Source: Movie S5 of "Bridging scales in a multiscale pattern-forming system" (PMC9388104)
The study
The authors combine simulations and cell-free experiments to ask how spatial differences in chamber height affect protein patterns made by the E. coli Min system. MinD and MinE cycle between solution and a lipid membrane, using ATP.

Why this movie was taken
It is one of the experiments with purified Min proteins in a wedge-shaped microfluidic chamber, whose height changes gradually along its length (typically about 2 to 50 µm). There are no cells. Top and bottom glass are both coated with a lipid bilayer. About 1 µM MinD and 1 µM MinE with ATP were injected rapidly; a fraction of each is fluorescent (MinD-Cy3, MinE-Cy5). The movie is a single greyscale strip along the wedge, apparently stitched from adjacent fields. Brightness reports labelled Min protein, but which of the two is not stated, nor which end is the shallow one. Spinning-disk microscope, 20× objective. The printed clock runs 00:00 to 01:32, read as hours:minutes (about one frame per minute). Scale bar 500 µm.

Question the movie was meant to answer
What patterns do the Min proteins form at different positions along the wedge, and do they change over time?

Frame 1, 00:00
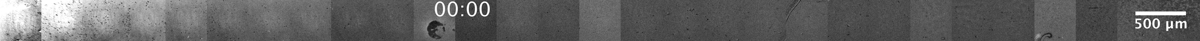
The system is a cell-free Min oscillator: purified MinD, MinE and ATP in solution between two lipid bilayers. From other work, MinD-ATP binds membrane and recruits more MinD. MinD also recruits MinE, which triggers ATP hydrolysis and releases MinD-ADP. MinD must then exchange ADP for ATP in solution before it can rebind. This cycle redistributes the proteins without making or destroying them, and in *E. coli* its pole-to-pole oscillation keeps the division site at mid-cell. Here the wedge varies the volume of solution above each patch of membrane. In flat chambers, height alone shifted Min proteins between chaotic standing waves (2–6 µm), near-uniform oscillations (about 15 µm) and travelling waves (57 µm), with several patterns possible at intermediate heights (PMC8175580).

At this first time point, Min proteins are almost unpatterned: most of the strip is smooth. The exception is one sharply bounded dark patch nearly 200 µm across in mid-strip, probably membrane already cleared of protein. Labelled protein gives a strong signal at one end that falls to a nearly even grey along the rest. The bright end could be the deeper one, with more labelled protein in the optical section, or could hold more membrane-bound or freshly injected protein. Its small dark specks lack regular spacing and are probably bilayer defects or debris. One frame cannot exclude uniform oscillations in time.

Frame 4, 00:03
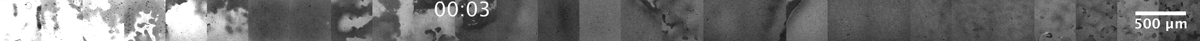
Within one minute the Min proteins have already left their nearly even state, and by 00:03 they are organised into membrane domains rich or poor in protein. Lobed protein-poor domains open in mid-strip at 00:01, around where the first dark patch lay. At the bright end, large irregular patches load so strongly by 00:02–00:03 that much of their signal saturates, beside sharply bounded depleted ones. This contrast probably reflects MinD recruiting more MinD until MinE clears it, amplifying small initial differences. More protein per membrane area would fit the stronger signal there, but does not prove that this end is deeper.

Patterns differ along the wedge. At the opposite end, depleted spots under about 100 µm appeared by 00:01, became a mottled mosaic by 00:02 and were fainter by 00:03. Much of the middle stays smooth while brightness over whole fields falls and rises from minute to minute, as expected if broad areas oscillate nearly in unison. Such near-uniform oscillations are known from chambers of intermediate height (PMC8175580). Domains cut off at field borders show that the fields were imaged at different moments, so steps there may reflect oscillation phase. One-minute sampling cannot establish the period or wave direction.

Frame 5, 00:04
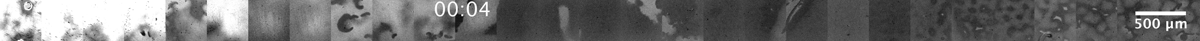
Within one minute, Min proteins in the protein-rich end of the wedge have unloaded from some membrane patches and loaded onto others. In two adjoining areas beside that end, one lost most of its intense signal, while its neighbour, which had held a branched rich domain in grey membrane, became almost uniformly protein-rich. Unloading argues against simple filling by injected protein and fits local attachment–release cycles: MinD probably builds up where it can recruit more MinD, while MinE clears it elsewhere. The two areas meet exactly at a field border, where domains are cut off, so part of their difference in phase may come from being imaged at different moments.

Through much of the middle, the membrane is now protein-poor, with only isolated rich islands and streaks. At the opposite end, the mosaic that had faded at 00:03 is clear again, with depleted spots set in a richer network. Its earlier fading was therefore not a lasting loss of pattern; repeated oscillation is likely, but too coarsely sampled to time.

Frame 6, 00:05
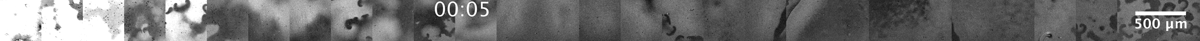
The Min proteins have reversed their loading in the two adjoining areas beside the protein-rich end. The patch that had just filled is now largely stripped, keeping one moderately loaded lobe, while its neighbour has gone from grey to strongly protein-rich. This rapid reversal strengthens the case for repeated attachment and release over steady filling. MinE has probably driven MinD off one patch while ATP-loaded MinD rebuilt on the other.

In the refilled patch, protein-poor membrane forms a thin hook with sharp edges. Similar curled depleted bands replace part of the rounded mosaic at the opposite end, where other stretches have become nearly smooth. These could be curling waves, with MinE-driven clearing along the bands, but one-minute sampling shows no propagation direction.

Through much of the middle, the isolated rich islands have given way to smoother, somewhat higher signal, with a few sharp protein-poor streaks. Protein has probably rebound broadly there, although signal from solution could contribute.

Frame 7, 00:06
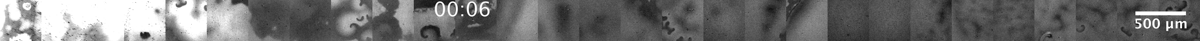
The Min proteins have refilled the patch they had just stripped, so this stretch of membrane has now gone from rich to poor to rich within two minutes. That completes a visible attachment–release cycle. The alternation may not give the true period, because sampling once a minute could skip cycles.

Reloading was not uniform. Most of the grey membrane is now intensely protein-rich, while a sharply bounded hole has opened where the most loaded lobe stood at 00:05. A pair of small depleted slits lay at the same spot at 00:04, so this place repeatedly runs ahead of its surroundings. Membrane that loaded first has thus been cleared first, as expected if MinE accumulates on MinD-rich membrane and then drives MinD off. A second depleted spot has blurred edges; it may lie on the opposite bilayer, out of focus.

The adjoining patch, loaded at 00:05, stays mostly rich around depleted hooks and one cleared flank. The two patches are therefore no longer opposite in loading, and their lag is not fixed from minute to minute as sampled here. At the opposite end, some smooth membrane has become finely mottled, without the intense loading seen here.

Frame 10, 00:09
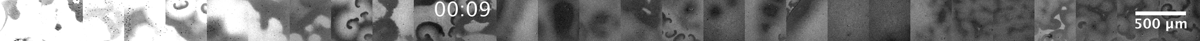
The Min proteins have cycled through different loading states, and from beside the bright end through most of the wedge they are back close to their 00:06 arrangement. Beside the protein-rich end, a sharply edged rich domain gave way to diffuse loading, then re-formed near its old place with a more lobed front. In the middle, blurred depleted areas became protein-rich islands at 00:07 while nearby membrane was poor, then were depleted again by 00:08. Attachment and release therefore repeat locally. Three minutes probably spans roughly a whole number of cycles there. The bright end itself does not match its 00:06 state; its first fields repeat every two minutes instead, so the local beat differs along the wedge.

Several depleted hooks beside the protein-rich end persisted near the same positions while changing shape, which suggests rotating spiral waves, although rotation is not resolved. At the opposite end, rich islands and networks at 00:07 nearly vanished by 00:08, and a depleted labyrinth reappeared at 00:09. Within mid-wedge footprints, rich states have sharp edges and poor states blurred ones. The blurred domains may belong to the opposite bilayer; flat chambers of intermediate height do show antiphase loading of the two membranes (PMC8175580). Gradual reloading could also blur an edge.

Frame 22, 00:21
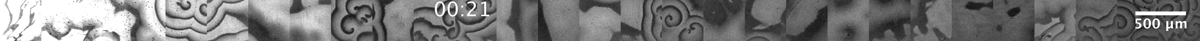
The Min proteins are now organising more of the membrane into travelling-wave patterns. The small depleted hooks seen at 00:09 have grown into multi-turn spirals wrapped by nested, narrow protein-poor bands roughly 100 µm apart. Their cores stay near the same places, which strengthens the spiral reading, although one-minute sampling still hides the rotation.

The spiral regions expand gradually at several positions along the wedge. Beside the rich end, thin depleted bands reach from one spiral region by 00:17–00:21 into neighbouring membrane that had been loading and clearing in broad, blurred domains. Spirals probably cycle faster than that membrane and so entrain it. The narrow bands suggest that MinE-driven clearing is brief and MinD soon reloads behind it. Cusped outlines probably mark where wavefronts meet and cancel.

Between spirals, broad patches still alternate between rich and poor. At the opposite end, spiral bands replace much of the labyrinth, so takeover is not confined to one height.

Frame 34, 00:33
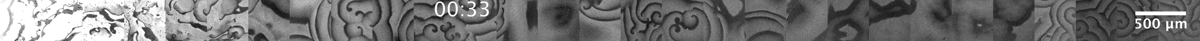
Travelling waves continue to take over Min-protein membrane that had been oscillating in broad patches. In mid-wedge, the spiral regions widen and fill with more curled, nested depleted bands. Beside one, a sharply edged arc enters a broadly alternating patch from 00:25 and advances through 00:33. Spiral waves probably arrive before the slower patch can reload and clear on its own, so successive MinE-driven clearing fronts take over its timing. Near the opposite end, nested bands likewise fill a further field about 400 µm wide.

Patches not yet invaded still keep a regular beat: similar rich islands and depleted edges at 00:21 and 00:23 return at 00:29 and 00:31. Eight minutes therefore probably holds a whole number of cycles. States three and five minutes apart are also alike, but less closely; a period near 2.7 or 1.6 minutes would fit all three, and this sampling cannot choose between them.

At the bright end, broad rich domains break into irregular fragments from about 00:23–00:27, and by 00:31–00:33 similar disorder disrupts the neighbouring orderly spiral bands. Spirals are thus not the stable endpoint everywhere. Local height or protein supply may explain this, but neither can be separated here.

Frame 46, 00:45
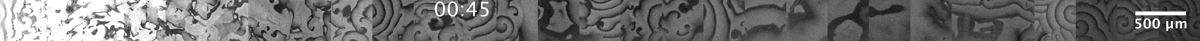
Disordered Min patterns now spread from the bright end toward mid-wedge by roughly 1 mm in 12 minutes. A patch that had oscillated as broad domains bordered by a wide depleted band breaks up from about 00:36 into small hooks, holes and irregular fronts, and by 00:45 the near edge of the next nested spiral region is fragmenting too. Attachment and MinE-driven clearing continue there, but neighbouring membrane no longer stays coordinated. It resembles the turbulence of spiral defects known from flat chambers about 25 µm high (PMC8175580). Wedge height is fixed, so height alone cannot explain a moving boundary. Protein redistribution or invasion by the irregular waves probably contributes.

Deeper into mid-wedge, spirals persist. Uninvaded patches between spirals still load and clear regularly, but their beat is shifting. One mid-wedge patch still repeats after eight minutes, from 00:33 to 00:41. Toward the opposite end, eight-minute matches have largely gone and membrane now repeats best after three minutes.

Near the opposite end, spirals stay ordered, and from 00:41 to 00:45 their thin depleted bands extend far into a neighbouring broad-patch area, supporting entrainment by the spirals.

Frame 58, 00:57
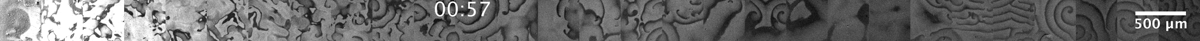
The Min proteins are forming new wave sources while spirals take over more slowly oscillating membrane. In mid-wedge, broad straight fronts at 00:45–00:49 give way by 00:52–00:57 to a mirror-image pair of depleted hooks. Probably a MinE-driven clearing front broke where MinD had not reloaded enough to sustain it, and its free ends curled into counter-rotating spirals, though rotation is not resolved. Near the opposite end, thin, near-parallel depleted bands replace most of the remaining broad pattern by 00:57, and their arcs are starting into the next broad patch, so entrainment is still advancing there.

Uninvaded membrane between them still oscillates: its states at 00:45, 00:47 and 00:49 recur at 00:51, 00:53 and 00:55, and repeat after three minutes as well. The eight-minute match seen at 00:21–00:31 has gone. A small, gradual change in period would produce this shift, so the beat is not fixed; its true period remains unknown.

Disorder continues to erode the near edge of the spirals, more slowly than before. At the extreme bright end, Min proteins form rings around a rounded domain, then a broader, dimmer patch, suggesting local reorganisation or protein loss.

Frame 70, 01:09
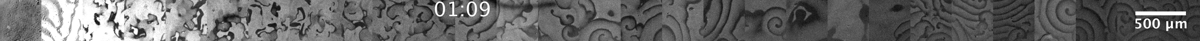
The Min proteins stop forming patterns at the extreme bright end. A rich domain wrapped around cleared membrane at 00:57 shrinks to thin arcs by 01:03 and is gone by about 01:06, leaving nearly uniform, dimmer signal. This supports the loss suspected earlier. MinD recruitment there probably no longer outpaces MinE-driven release, perhaps because protein was redistributed or the MinE/MinD balance shifted; ATP depletion is possible, but adjacent membrane stays active. That neighbour reorganises from irregular fragments into elongated, roughly aligned rich and poor bands, so the disorder can give way to more ordered patterns.

On the disorder's other side, more nested spiral bands break into hooks and short fronts, extending the invasion by several hundred micrometres. Farther along, rounded fronts and spirals fill broad patches, and the mirror-image hooks give way to one prominent spiral, so that pairing was transient. Toward the opposite end, the near-parallel bands finish replacing one broad patch, and from about 01:03 a train of them enters the next. The few patches not yet invaded repeat almost exactly every three minutes.

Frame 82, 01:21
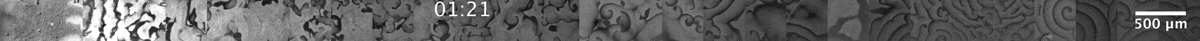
The patternless state now spreads inward from the bright end. The elongated protein-rich bands that had replaced the disorder shorten from their outer ends, retreating about 300 µm by 01:21, mostly after 01:12, until only stubs remain. The signal left behind resembles the gaps between bands, so rich membrane is being lost rather than gaps filled. MinD self-recruitment probably fails there, through protein redistribution or a rising MinE/MinD ratio; neither is measured.

Just inward, Min proteins replace irregular fragments with wavy, roughly parallel bands across the wedge by 01:19–01:21. Banding is thus probably a transitional stage between disorder and quiescence, and the sequence moves through membrane of fixed height.

Disorder still breaks nearby spirals into hooks, while the prominent mid-wedge spiral loses its tight coil after 01:15 to broad, irregular depleted areas. Elsewhere travelling waves still gain ground: trains of depleted bands spread across one of the last broad patches and, from 01:17, enter another from its edge. The remaining broad membrane keeps its three-minute recurrence, though less exactly. Near the opposite end, spirals persist, but some parallel bands become shorter and more maze-like.

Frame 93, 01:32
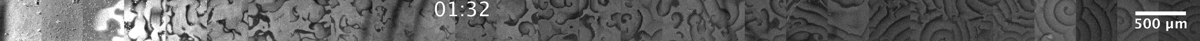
The Min proteins keep losing pattern from the bright end inward, at about the earlier pace of roughly 300 µm in 11 minutes. The wavy bands formed there by 01:21 break into irregular rich domains by 01:25, then shrink to a few lobes by 01:32, leaving even signal. As before, rich membrane disappears instead of gaps filling, so MinD self-recruitment probably fails there. At the extreme end, however, the featureless signal rises by about half after 01:21. Labelled protein is therefore not simply vanishing; more may sit in solution or bind without cycling, although uneven illumination could contribute. The next membrane inward turns its fragments into wavy bands by 01:28, repeating the sequence disorder, bands, quiescence and supporting banding as a transitional stage.

In mid-wedge, hooks and short fronts replace more of the larger spirals and fill most of the broad depleted areas. The last broad patch still loads and clears until about 01:30, then depleted bands cross it from opposite sides, so travelling waves take over almost the last of the near-uniform oscillation. Toward the opposite end, spirals and maze-like bands persist. Different patterns thus coexist along the wedge, but their boundaries move, so height alone does not fix them. Blurred dark streaks seen briefly across some fields are probably shadows, not MinE-driven clearing.

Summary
Purified Min proteins cycle between solution and two lipid bilayers. From other work, MinD-ATP binds membrane and recruits more MinD as well as MinE; MinE then triggers ATP hydrolysis and releases MinD, which must exchange its nucleotide before rebinding. Here the proteins left a nearly even state within about one minute. By 00:03–00:09, broad patches through the middle loaded and cleared nearly in unison, while small depleted spots, networks and hooks formed elsewhere. By 00:21 several hooks had become nested spirals, whose waves took over much of the broadly oscillating membrane by 00:57 and almost all the rest by 01:32. From about 00:23–00:27, irregular fragments appeared near the bright end, then spread toward mid-wedge, breaking spirals into hooks. Pattern disappeared at the extreme bright end by about 01:06, and this quiet zone spread inward through transient bands. At 01:32 the Min proteins were quiet at the bright end, disordered through much of the middle, and arranged in spirals and maze-like bands toward the opposite end.

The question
The movie answers partly. Pattern type differs along the wedge and clearly changes over time: near-uniform oscillations come first and travelling waves replace them. At 00:05, broad rich and poor domains near the bright end contrast with small depleted spots and hooks at the other. At 00:21, spirals coexist with broad oscillating patches; at 00:57, disorder lies beside spirals and near-parallel bands; at 01:32, a patternless zone, disorder and spirals occur in sequence. The movie cannot assign these patterns to heights, because the shallow end is not identified and the same fixed-height membrane changes pattern. Flat chambers of intermediate height also supported more than one pattern under the same conditions (PMC8175580), so history and neighbours can matter as well as height. One-minute sampling leaves periods and wave directions unresolved, and fields imaged at different moments make phase differences across their borders unreliable.

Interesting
First, spirals replaced broad oscillations at several positions. They probably entrain slower membrane by cycling faster (moderately sure). Before takeover, the broad patches' best recurrence shifted from eight minutes to three, fitting a gradual change in period. Imaging every few seconds would compare periods across the boundary and reveal rotation.

Second, near the bright end, disorder, bands and quiescence followed one another and moved inward, the quiet edge advancing about 300 µm in 11–12 minutes. The progression is clear; its cause is not. A companion wedge run (Movie S7) also lost pattern at its bright end through retreating bands, so this is probably not unique to one chamber. A drifting MinE/MinD ratio, protein redistribution or local ATP loss could stop MinD self-recruitment, but the late rise in featureless signal argues against simple loss of labelled protein. Imaging MinD-Cy3 and MinE-Cy5 separately, adding ATP or either protein, and running flat chambers for the same time would help separate these.

Third, in the broad patches the same footprints alternated between sharp-edged rich and blurred poor states. The two bilayers may load in antiphase, as seen in flat chambers 26–30 µm high (PMC8175580), though gradual reloading could also blur edges (low confidence). Focusing on each bilayer in turn at known heights would test this.

